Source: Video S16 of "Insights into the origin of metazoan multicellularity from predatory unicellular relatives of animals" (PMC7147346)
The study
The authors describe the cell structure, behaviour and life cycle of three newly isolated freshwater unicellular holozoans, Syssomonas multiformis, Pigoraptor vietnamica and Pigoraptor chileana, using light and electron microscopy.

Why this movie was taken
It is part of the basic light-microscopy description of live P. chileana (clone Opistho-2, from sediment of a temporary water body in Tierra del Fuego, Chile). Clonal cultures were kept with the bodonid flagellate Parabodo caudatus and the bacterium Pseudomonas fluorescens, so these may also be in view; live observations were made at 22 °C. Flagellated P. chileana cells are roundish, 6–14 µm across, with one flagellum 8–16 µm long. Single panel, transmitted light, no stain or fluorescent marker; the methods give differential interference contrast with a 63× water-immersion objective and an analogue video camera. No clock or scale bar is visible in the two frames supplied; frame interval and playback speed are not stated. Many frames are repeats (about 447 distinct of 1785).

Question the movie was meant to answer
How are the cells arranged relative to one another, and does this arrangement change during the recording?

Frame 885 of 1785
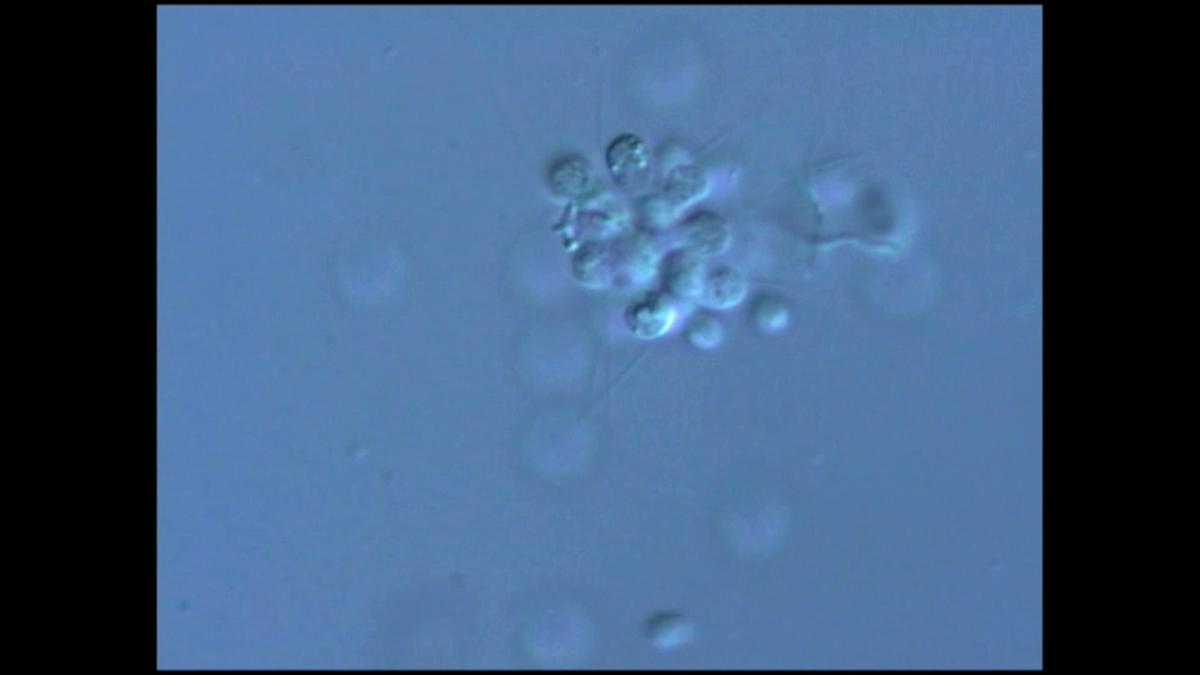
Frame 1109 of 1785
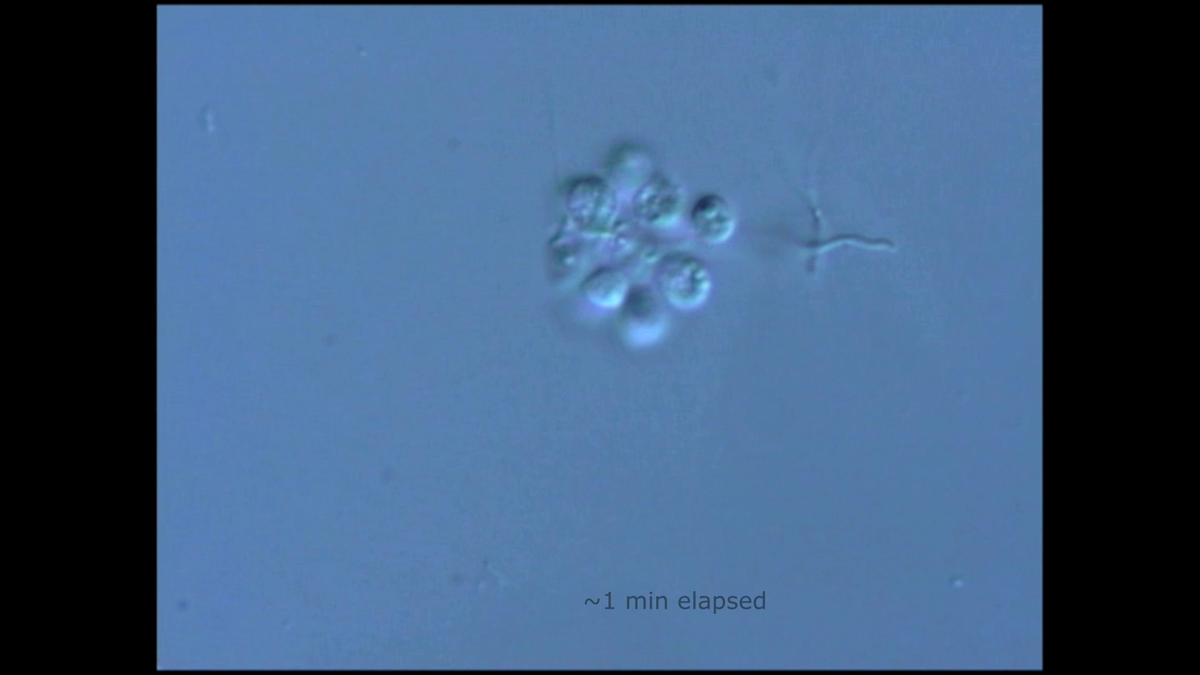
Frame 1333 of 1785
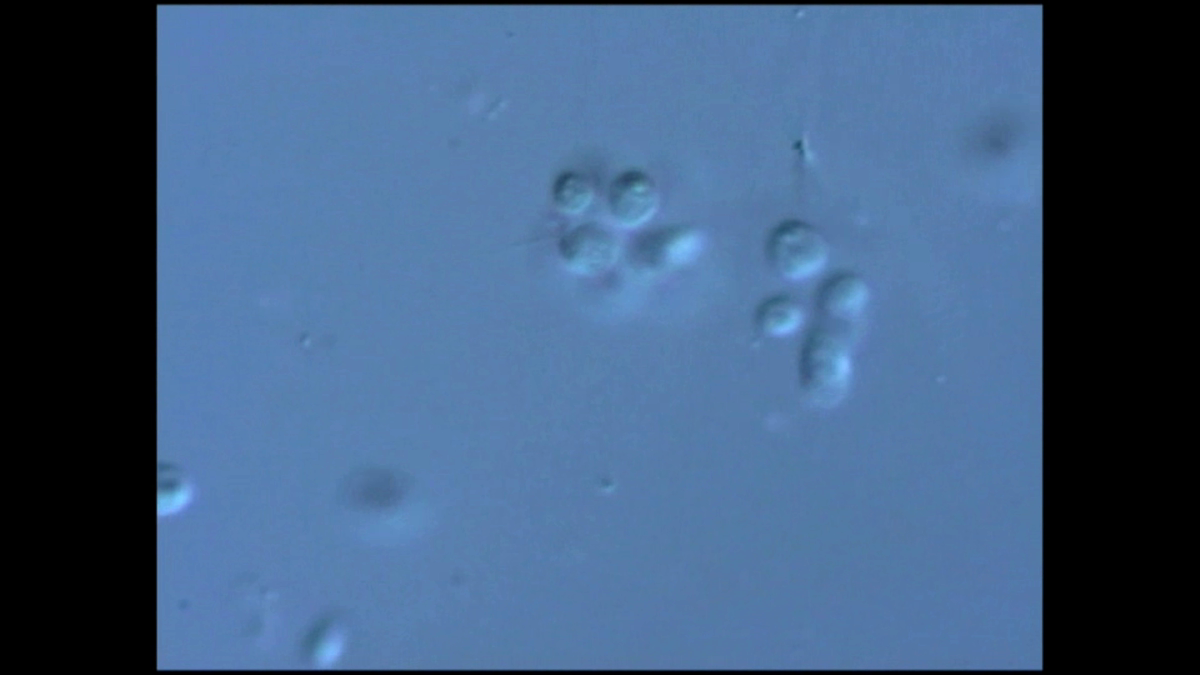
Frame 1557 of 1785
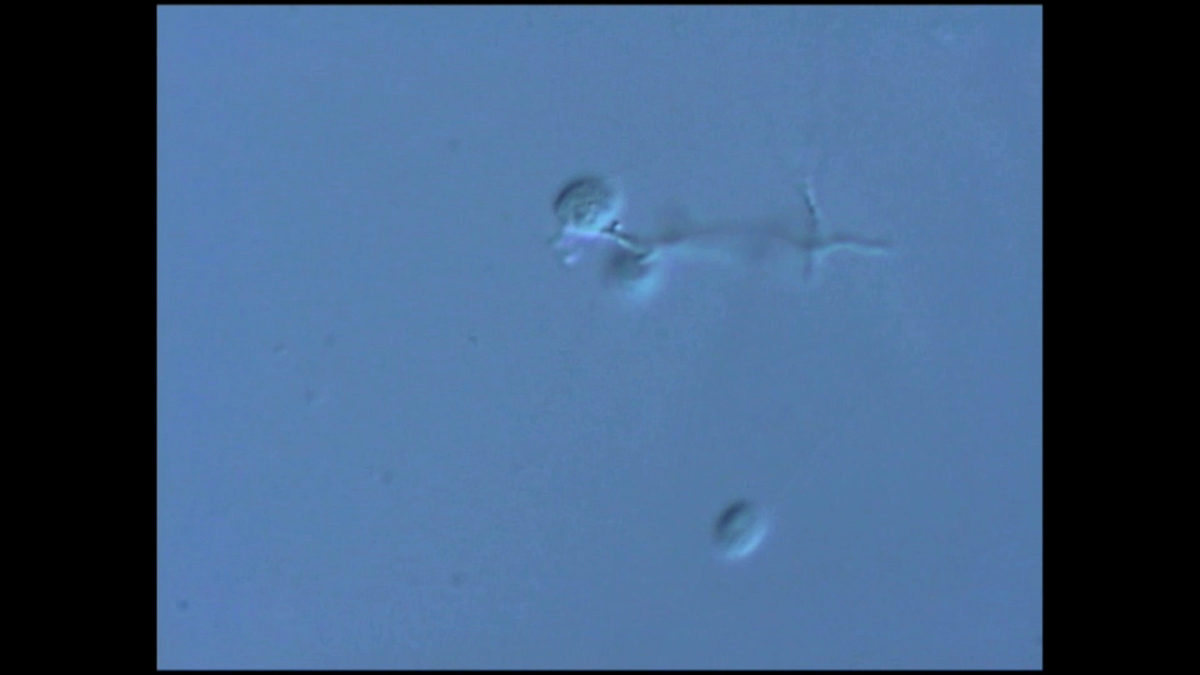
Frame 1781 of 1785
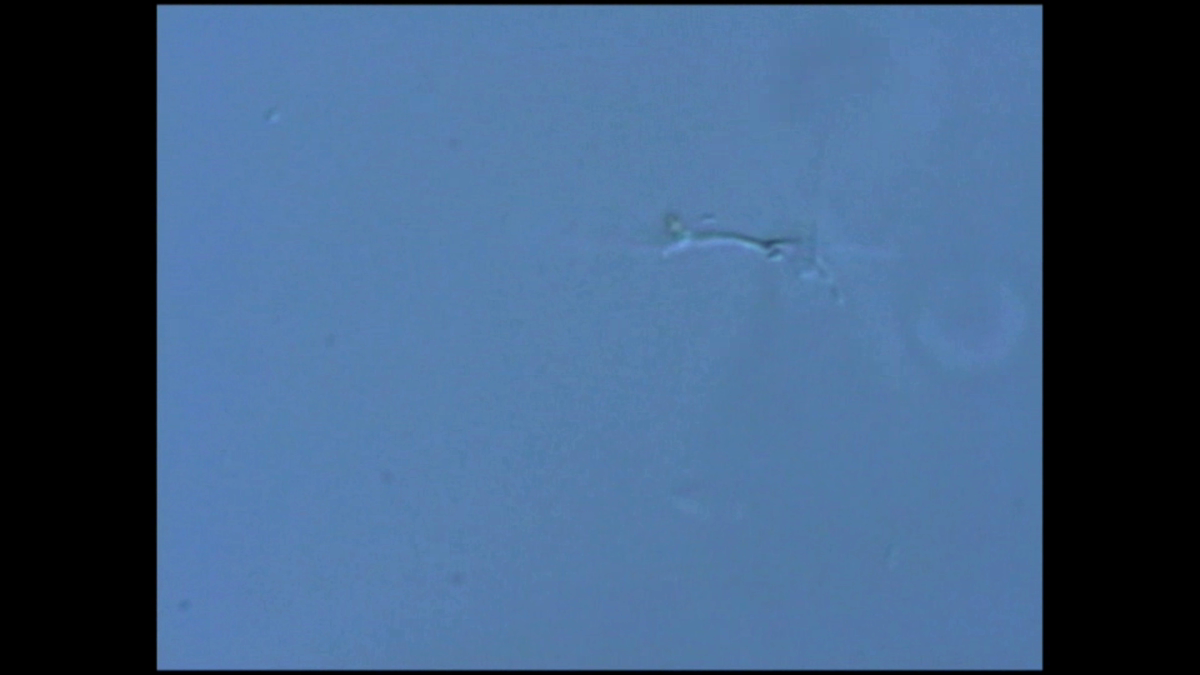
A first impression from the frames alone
A cluster of five or six cells detaches as a unit and travels around the core. Seen: a side group extends from the core (1173), separates as a cluster (1275) and is next found beside the fork's upright arm (1326-1333), while several core cells keep their places. Its members rearrange but remain together. Inference: cells can hold each other without the strand, through weak adhesion, entangled processes or a shared invisible matrix. Fragmentation by groups, rather than only cell-by-cell loss, is a less expected way for a loose aggregate to break up. A local current is an alternative for the movement.

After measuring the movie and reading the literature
A small clump leaves, rolls, then splits up
In one event in one movie, about six cells left a loose gathering of single-celled relatives of animals as one clump, rolled and moved around it away from the visible strand, and then split into a trio, a pair and one cell that went back to the gathering.

What is missing comes first. This is one event in one movie. A proper flow test beside the clump failed for want of tracers, three-dimensional tracks and adhesion tests cannot be made from this file, and Fig. 1d of the paper was not opened.

The observation itself is real. A crowd of Pigoraptor chileana on a branched strand thins to a small core. Between the '~1 min elapsed' dissolve and the next one at about frame 1444 I saw no splice in the frames viewed. A group on the lower side, marked by one large cell, sags off (1165-1198), is briefly defocused, reappears as a chain still touching the core (1255-1270), and is free by 1285-1300. Five to six cells are resolved; one may have joined late.

The group arcs right and then up to just below the fork's upright arm, about 90 um of path, while the core keeps its place. It rolls: the large cell swings about 270 degrees around the centre. The turn is not rigid; the bearing slips back at 1336-1348 and the radius shrinks at 1360. Positions are two-dimensional and partly hand-read.

The first reader stopped before the clump opened, at 1360-1372, into a single large cell, a pair and a trio. Two trio cells stay 8.9-11.5 um apart in 8 of 8 samples; the pair stays 8.9-10.5 um apart in 12 of 14 and reads 13 um in the last two. The large cell goes back to the core. So 'remain together' holds only for a time.

A current alone explains this poorly: one free swimmer crosses on another course while the clump lingers, one distant speck barely moves while the clump climbs, and the fragments part in different directions. Weak drift is not excluded. Cells probably held one another away from the visible strand; whether by membrane, thread, mucus or a carried scrap of food is untested, as is flagellar drive.

Sampling found no repeat in 0 of 4 other movies, including the one other P. chileana movie. Syssomonas S12 shows a free-floating small cluster, so self-holding groups are not new.

The paper calls these aggregations temporary and easily disintegrating and pictures a small clump in Fig. 11c. The passages read do not describe shedding of a moving clump, stepwise break-up or return of a cell. I rate it one clear example of a known loose, reversible aggregation.

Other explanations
1. Local current carrying unattached cells: about 0.07. The proper test (tracers beside the clump) could not be run: automatic tracking gave no usable tracks and most specks look stuck. Weaker evidence against: in 1342-1375 one free swimmer goes from (419,560) to (535,106) while the cluster stays near (804-825, 295-358); one distant speck moves only from (521,549) to (559,548) in 1309-1327 while the cluster goes from (767,433) to (817,319); the large cell returns to the core as the trio goes downward. The speck's rightward drift does suggest some weak flow.
2. Overlap in projection or coincidental swimming together: about 0.06. Needs 3D tracks, not available; the long shared path and turn argue against it.
3. Cells held only by an unseen scrap of strand, prey remnant, mucus or thread: about 0.13. Fine lines are seen near the cluster at 1285-1291 and 1330-1354 and may be flagella or threads. No body is visible between the cells.
4. Undivided daughters: about 0.03 for the whole group, as cell sizes differ and binary division is the mode described for Pigoraptor; more plausible for the pair alone.
5. Splice or focus artefact: about 0.01; no dissolve between 1085 and 1441 in the frames viewed.

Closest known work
Nearest, opened: PMC7147346 (source paper). Same: clone, movie, temporary and easily disintegrating aggregations, small free clumps pictured (Fig. 11c), floating rosette-like groups in Syssomonas. Left as new: one observed shedding of a 5-6-cell moving clump, its stepwise break-up and the return of one member.
PMC13366479 (opened by keyword only): aggregation in Ministeria vibrans, with physical disruption of aggregates; the passages returned do not describe spontaneous release of moving clumps.
PMC3870316 (abstract only, not opened): regulated aggregation in the filasterean Capsaspora, amoeboid.
PMC7616088 (abstract only, not opened): swimming choanoflagellate sheets; a moving multicellular group of a different organism and organisation.

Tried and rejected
Flow test: automatic particle linking gave no usable tracks; most detections at 1285-1294 look like stationary debris, which cannot report flow. Speed: not attempted, frame interval unknown. Segmentation before 1294 merges cluster and core, and at 1318-1324 the blob is contaminated or clipped, so positions there were read by eye. The rotation centre includes the large cell itself, so its bearing is approximate. Spacing was measured from hand-placed seeds. Exact repeat frames were not found among the kept frames at the threshold used. Literature searches returned no closer report. A second event of the kind was looked for in 4 movies and not found.

